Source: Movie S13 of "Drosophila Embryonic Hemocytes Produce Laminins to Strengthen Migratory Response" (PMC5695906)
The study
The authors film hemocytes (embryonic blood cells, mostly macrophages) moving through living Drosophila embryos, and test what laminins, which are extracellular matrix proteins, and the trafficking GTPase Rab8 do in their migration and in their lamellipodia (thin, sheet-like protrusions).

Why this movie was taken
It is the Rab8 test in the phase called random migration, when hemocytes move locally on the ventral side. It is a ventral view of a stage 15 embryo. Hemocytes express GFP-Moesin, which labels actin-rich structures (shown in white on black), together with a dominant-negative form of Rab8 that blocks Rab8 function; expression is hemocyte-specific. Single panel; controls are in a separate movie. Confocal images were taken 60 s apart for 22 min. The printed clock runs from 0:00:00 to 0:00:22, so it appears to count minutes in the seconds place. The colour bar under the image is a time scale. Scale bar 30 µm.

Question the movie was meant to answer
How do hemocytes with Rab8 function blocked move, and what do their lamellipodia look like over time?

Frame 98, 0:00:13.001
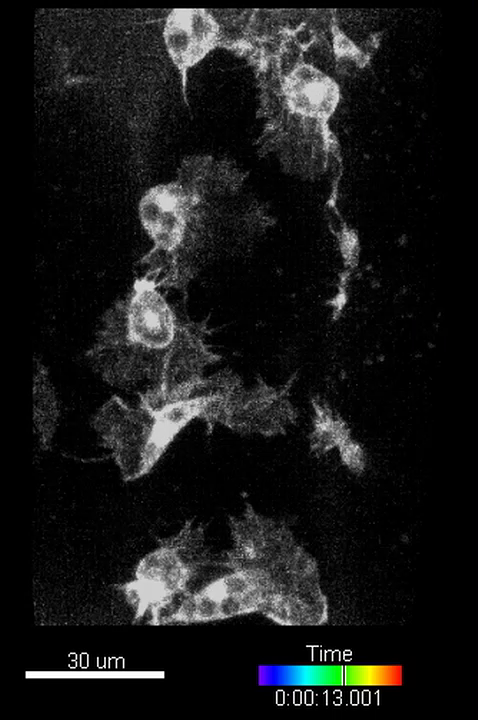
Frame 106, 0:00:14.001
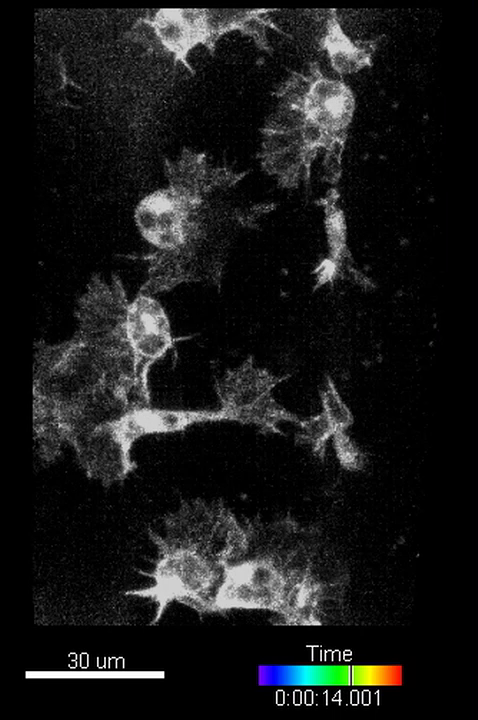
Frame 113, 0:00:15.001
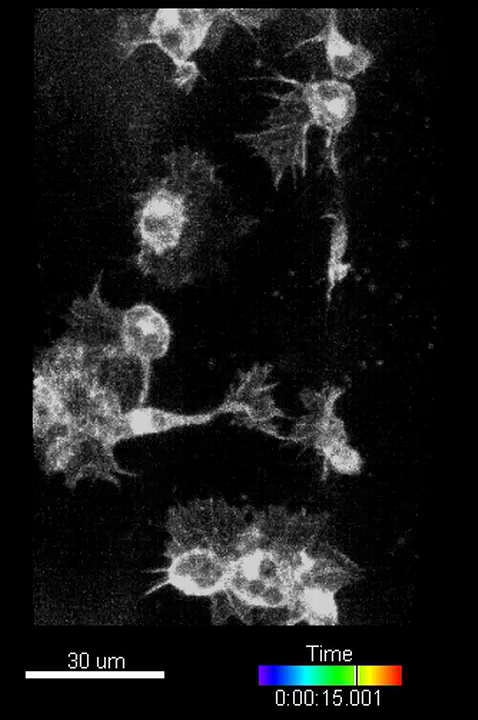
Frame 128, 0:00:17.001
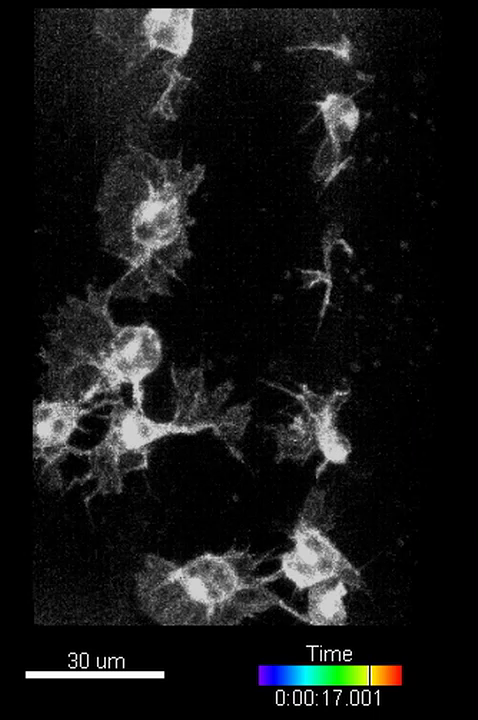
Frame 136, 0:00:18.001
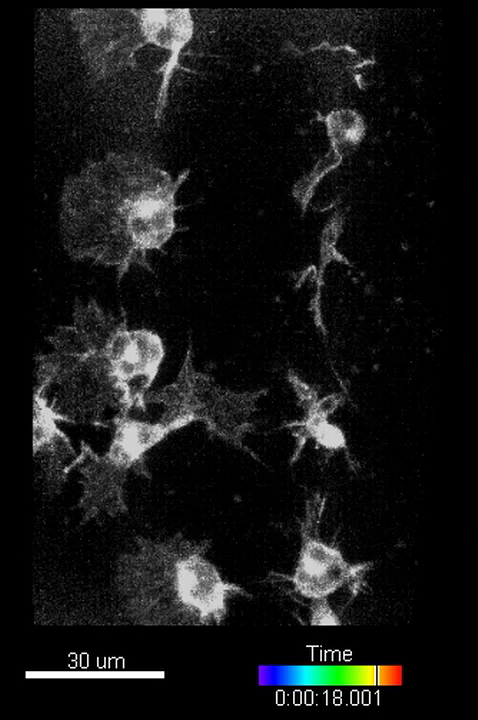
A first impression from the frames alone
Four cells of one row come to point their main lamellipodia the same lateral way. Seen: around minutes 10-12 most sheets in this row point medially or in mixed directions. The posterior partner shifts its main sheet laterally at minutes 13-14, and the front cell and posterior runner do so at minutes 17-18. By minutes 18-21 the anterior-most cell also shows its sheet on the lateral or posterior-lateral side. Most of these cells are not visibly touching one another at that time. The central cell is the exception: it keeps its main sheet medial, toward the hemocyte it contacts across the gap. Inference: pairwise contact repulsion explains each flip less easily than a shared influence would. That influence could be a guidance or matrix cue, space opening laterally as the far lateral cell leaves, or a slow roll of the embryo that brings lateral sheets into focus. Four cells is few, so chance is a real alternative.

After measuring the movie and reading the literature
Four blood cells briefly face the same way
In one fly embryo, four of five neighbouring blood cells end the movie with their thin sheets pointing to the same side; they turned at different times, two of the four after parting from a neighbour, and one movie cannot tell coincidence from a shared cue.

What could not be tested comes first. I found no second live Rab8-blocked movie, there is no z-stack, and the event covers five cells in one embryo over 23 time points. Alignment-strength tests also went against a simple chance reading.

Hemocytes on the ventral side of a stage 15 embryo wander and repel one another on contact, which spaces them out. The first reader saw four cells of one column end with their lamellipodia on the same side and suspected a shared influence.

The alignment is there for four of five cells. Their mean left-right index went from +0.55 at 12 minutes, toward the gap between columns, to -0.69 to -0.87 at 18-22. Sheet area left of the column rose at least fivefold while that in the gap roughly halved.

The turns were not one event. The partner turned at 13-14 minutes, lost its bias at 18-19 and regained it at 20-22. The front cell, which had already faced left at 4-9, and the runner turned at 17. The anterior-most cell is cut by the image edge. The central cell stayed two-sided.

The direction's name is doubtful. In Movies S3 and S4 and Fig S3 the full-bodied row is the midline and lateral rows lie at the rim. The left column here is probably the midline, so 'lateral' may be wrong; this is inference.

A focus shift is unlikely, because gap-side sheets stay visible late. Space opening as the far cell leaves fits poorly: the partner turned while that cell arrived.

Two of four turns, the runner's and the anterior-most cell's, follow loss of contact on the right, as in described contact repulsion (PMC4398973). The front cell turned the wrong way for repulsion, and contact side hardly predicts turning overall (r = -0.18). Contact is therefore a plausible cause for two cells, not a shown one.

Chance tests disagree. By count, at least four of five cells share a side in 12-67% of shifted histories, and two cells turning together in the same minute is common (56-68%). By strength, all five give p 0.003-0.04, and four without the unreliable cell 0.02-0.13. One control embryo showed four or more cells on one side in 21-30% of frames, no more than shuffled.

The paper pools orientations by genotype (Fig 5H-I) and does not discuss neighbours. I favour overlapping individual turns (about 65%), with a shared cue or space effect open.

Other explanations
1. Shared tissue or matrix cue. About 12%. For: alignment-strength tests and B's turn without right-side contact. Against: staggered turns, C's relapse, D two-sided, B already left at 4-9 min, and same-minute turns common under the null. No cue was imaged; it cannot be tested here.

2. Filling of free space, or release of several cells from crowding. About 18%. For: left side nearly empty at 12 min (142 um2) and gap full (884), later reversed; A, B and E all become contact-free at about 17-18 min and keep their direction afterwards (mean change 0.08 in 7 contact-free cell-minutes, 0.31 in 45 with contact; few and not independent). Against the reader's version (far cell leaving): C turned while that cell arrived, and B and E turned before it left at about 18-19.

3. Slow roll or focus shift. About 2%. Against: 363-482 um2 of gap sheet still visible at 18-22 min and sharp gap-side sheets of D and right-column cells. Left haze rose briefly from about 1.5 to 3.6 grey levels. No z-stack, so not strictly excluded.

4. Segmentation or display artefact. About 3% for the whole alignment. It does affect A and the saturated first time point; B, C and E hold at three thresholds.

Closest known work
Nearest: PMC4398973 (opened in passages; Davis et al. 2015): colliding hemocytes retract lamellae together, then protrude away from the partner. Same: E's contact, tethers, separation and opposite sheet (1 clear case). Differs: PMC4398973 studies pairs; here a row's alignment in a Rab8DN embryo. Left as new: only an unreplicated 4-of-5 overlap in one Rab8DN embryo, whose cause is untested.

PMC4761371 (opened in passages): review; contact inhibition drives uniform hemocyte dispersal, citing Davis 2012, which my search did not return. No test of simultaneous orientation in the passages read.

PMC2830251 (opened in passages): midline line, then migration to nerve-cord edges; used for row identity.

PMC5695906 (source, opened).

PMC13661273 (abstract only): tissue flow polarises Xenopus myeloid cells; a lead for a shared cue, not tested here.

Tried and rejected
- Sheet measure without haze subtraction: A looked left-facing throughout; replaced.
- Two chance tests disagree: count-based (12-67%) and strength-based (p 0.003-0.13 for sets that include D). Both are reported; neither settles it with five cells.
- Contact side as predictor of turning: weak, r = -0.18. The proxy also counts overlap at territory borders.
- Sheet direction as predictor of body movement: strong only in E (r = 0.92), 0.05-0.28 in the other four.
- S4 LanB1 panel discarded (vitelline rings). S14 fixed, not usable.
- My first report said at least two cells turned after contact and that chance sufficed 'as often'; narrowed to two of four after losing contact, with cause untested.

